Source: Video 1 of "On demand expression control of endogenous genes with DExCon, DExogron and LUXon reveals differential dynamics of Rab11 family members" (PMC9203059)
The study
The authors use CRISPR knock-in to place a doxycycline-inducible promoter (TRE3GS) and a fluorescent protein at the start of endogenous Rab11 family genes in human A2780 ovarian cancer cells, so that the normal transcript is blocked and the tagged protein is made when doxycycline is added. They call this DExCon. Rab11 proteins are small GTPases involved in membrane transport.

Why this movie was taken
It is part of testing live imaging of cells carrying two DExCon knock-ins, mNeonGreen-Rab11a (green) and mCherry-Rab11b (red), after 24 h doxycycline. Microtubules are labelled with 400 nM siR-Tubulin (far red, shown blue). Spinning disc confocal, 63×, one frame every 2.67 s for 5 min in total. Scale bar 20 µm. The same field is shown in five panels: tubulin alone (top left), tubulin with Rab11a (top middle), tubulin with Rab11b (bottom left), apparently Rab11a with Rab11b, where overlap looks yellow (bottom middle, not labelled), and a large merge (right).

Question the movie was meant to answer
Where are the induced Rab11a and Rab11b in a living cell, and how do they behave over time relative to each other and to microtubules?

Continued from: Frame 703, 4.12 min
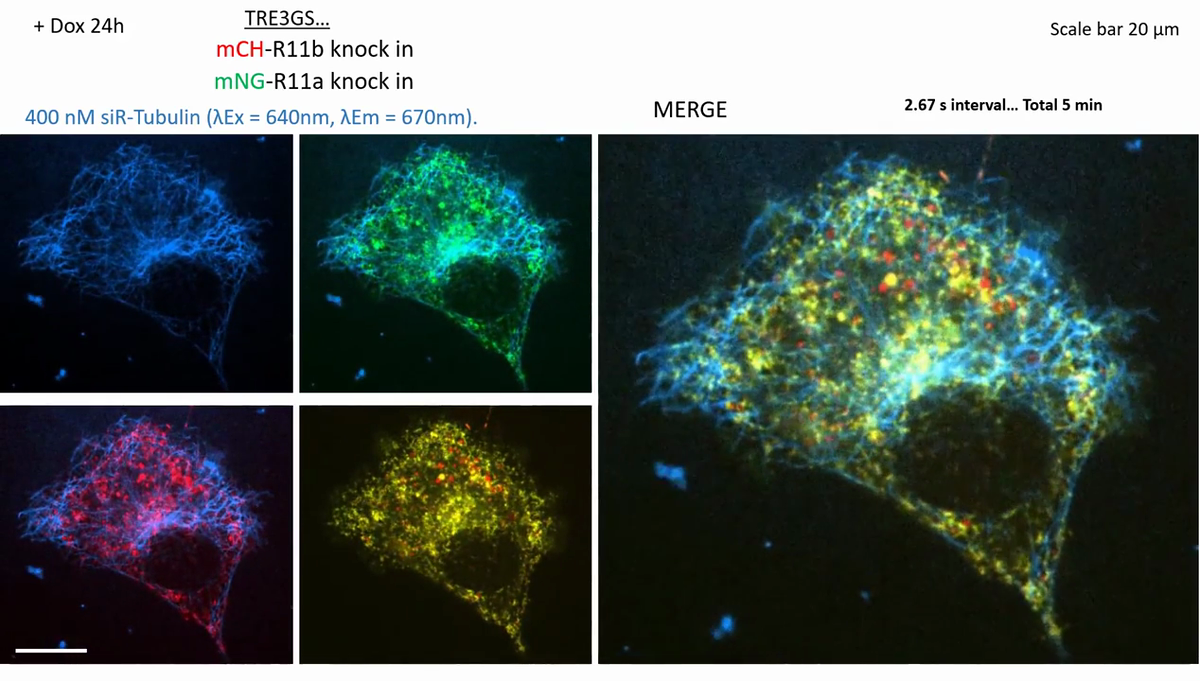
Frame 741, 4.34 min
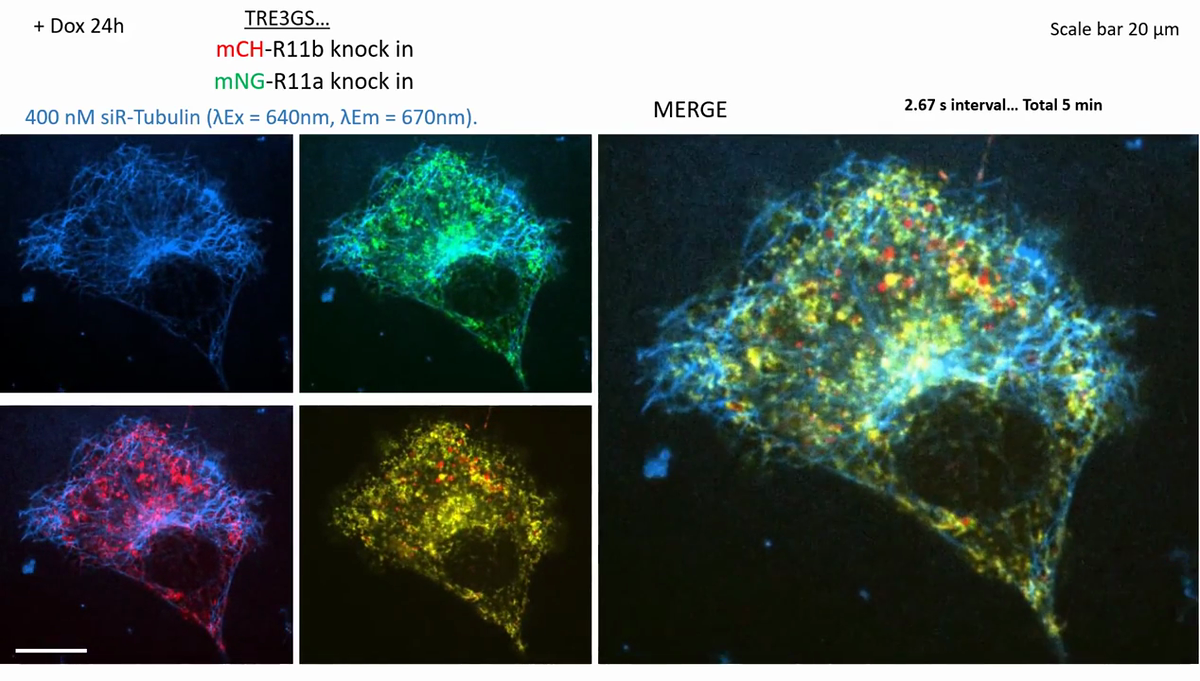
The cell stays in its steady state over these 13 s, with fine carriers still shifting around anchored hubs. One mCherry-dominated body remains against the large body carrying both Rabs, and their labels stay distinct. The two have been side by side throughout, so a chance passing is unlikely; they are probably tethered, or simply crowded together, since both barely move. Overlap at different depths is still possible. If they are touching, contact alone has not led to visible mixing.

The neighbour on the other side becomes paler and less distinctly mCherry-dominated. Other Rab-bearing membrane or microtubules passing over it, or a slight shift in depth, could cause this, so it is not evidence that the body has changed its contents.

The cluster toward the lateral protrusion, still carrying Rab11a and Rab11b together, remains one group and is slightly smaller at the end. The pericentrosomal pool, the tail-margin mCherry spot and the main microtubule bundles also hold their places.

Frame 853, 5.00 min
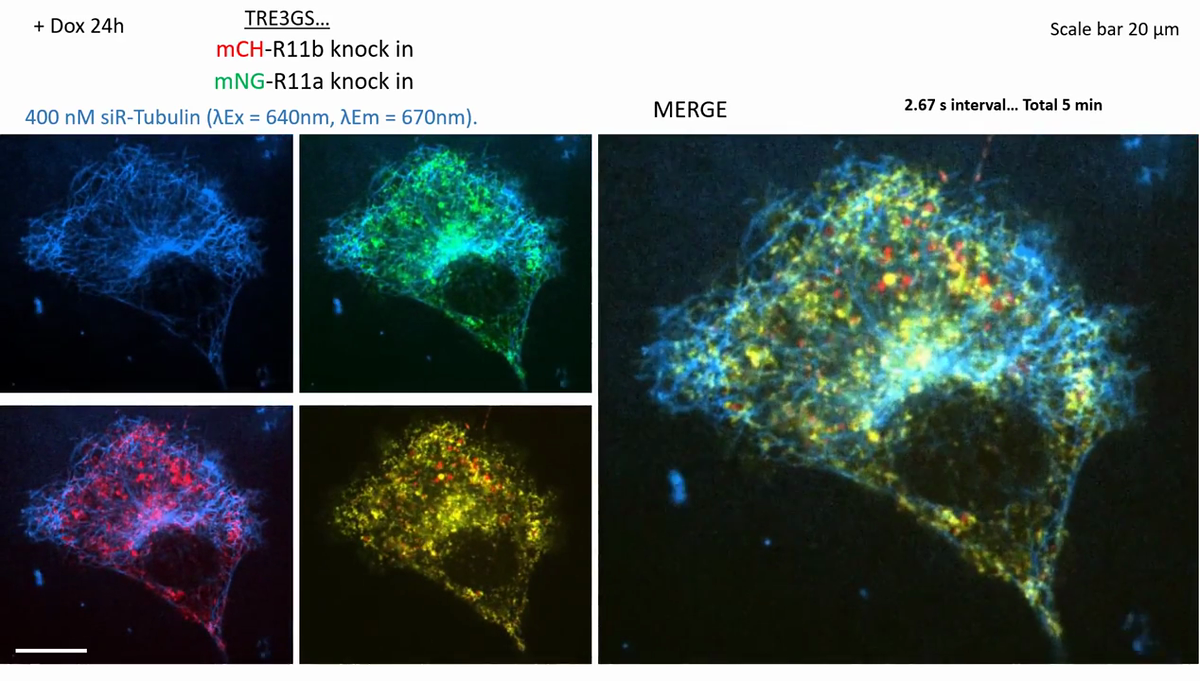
The cell ends the movie in the same working state, with Rab11 hubs anchored near the microtubule focus and fine carriers bearing both Rabs still rearranging between them. The large both-Rab body and the mCherry-dominated body against it remain side by side and distinct. The neighbour on the other side, which had paled, regains its mCherry-dominated look, so its change was probably overlap or depth rather than altered contents. The large body does not become visibly richer in mCherry, so nothing here shows fusion, and prolonged tethering or crowding remains the simplest reading.

The cluster toward the lateral protrusion, still carrying both Rabs, stays together. The large cluster that once lay between it and the pericentrosomal pool is now reduced to scattered pieces and a rounded both-Rab body. The bright end of the tail lies about 2 µm nearer the cell body than when it first came into view, though a faint extension persists.

Over five minutes, Rab11a and Rab11b are mostly remodelled together, suggesting shared recycling membranes. The persistent mCherry-dominated bodies probably include lysosomes, but an acidic-compartment marker would be needed to test that. The vesicles' arrangement fits microtubule-based positioning, though no run along a single track was resolved.

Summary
This A2780 cell sustains recycling-type membranes that carry induced Rab11a and Rab11b together. Both concentrate where microtubules converge, probably around the centrosome, and smaller carriers populate the periphery and tail. From other work, Rab11 effectors and opposing motors position such endosomes and send cargo back to the surface.

Throughout the movie the pericentrosomal pool stays anchored while its vesicles and the fine peripheral puncta turn over gradually: about half of the puncta stay within 0.3 µm over 20 s, and most over one short step (2.48–2.52 min). The clearest change is in the large cluster between the lateral protrusion and the pool. It loosens by 1.22 min, breaks up by 2.48 min and loses more than half its bright area by 5.00 min. A smaller cluster nearer the protrusion stays compact, varying only modestly in size. The bright end of the tail draws in by about 2 µm after 1.3 min, which suggests retraction, though a faint extension remains.

Large rounded bodies, one carrying both Rabs and others mCherry-dominated, persist with little movement. The microtubule array keeps its focus while its peripheral bundles splay and rearrange slowly. Puncta and microtubules crossing the nucleus disappear by about 2.5 min, probably because the focal plane rises.

The file holds about 202 distinct images. That fits 5 min only at about 1.5 s per image; at the stated 2.67 s it would last 9 min, so rates could be nearly twofold slower than the times used here.

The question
Partly answered. Induced Rab11a and Rab11b lie mostly on the same puncta and tubule-like membranes, densest at the microtubule focus and also in the periphery and tail (0.00, 2.52 and 5.00 min). Their fine patterns match closely at the same moment, less well a minute apart and not at all when slightly offset. They therefore move together rather than merely sharing a region. The exception is the mCherry-dominated bodies, which may hold degraded fusion protein rather than active Rab11b.

The relation to microtubules is less clear: the vesicles' arrangement fits the array, but Rab11 and tubulin detail overlap only weakly and no run along one filament was resolved. The Rab11 pattern also changes more slowly here than in the study's two companion cells without siR-Tubulin (Videos 2 and 3), on either time scale. SiR-Tubulin is built on docetaxel (PMC5762308), so it may have stabilised the tracks or slowed traffic. With one cell of each kind and no microtubule-disrupting control, differences between cells or in image processing could also explain this.

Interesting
1. mCherry-dominated bodies stay distinct beside a large body carrying both Rabs for the whole movie, one apparently touching it. They could be lysosomes or endosomes selective for Rab11b. From other work, mCherry persists in lysosomes (PMC3931630) and tolerates acid better than mNeonGreen (PMC6508812). Because Rab11 faces the cytosol, tag inside a lysosome would probably have arrived by autophagy or inward budding. Similar bodies appear in a cell without siR-Tubulin (Video 2), so that dye need not cause them. I moderately favour lysosomes. LysoTracker or LAMP1 labelling, swapped fluorophores and neutralisation with bafilomycin would help separate these.

2. The large cluster between the lateral protrusion and the pool disperses without sorting the two Rabs, while its smaller neighbour persists (1.22–5.00 min). Endosomes there may lose a tether, or a tubulated compartment may be consumed as carriers leave. Confidence is moderate that it disperses and low about why, since focus also rises. Fast volumetric imaging, photoactivated Rab11 and brief nocodazole or dynein inhibition would test this.

3. mCherry-dominated strands lie outside the cell's broad edge. The brightest part drifts out of the field, and the strand still in view loses more than half its mCherry signal while the cell loses less than a tenth. Focus leaving the substrate therefore explains the fading better than bleaching. They might be retraction fibres or shed membrane, carrying Rab11b or only residual mCherry. Confidence is low. A membrane dye, a migrasome marker such as TSPAN4 and longer imaging of migrating cells would test this.

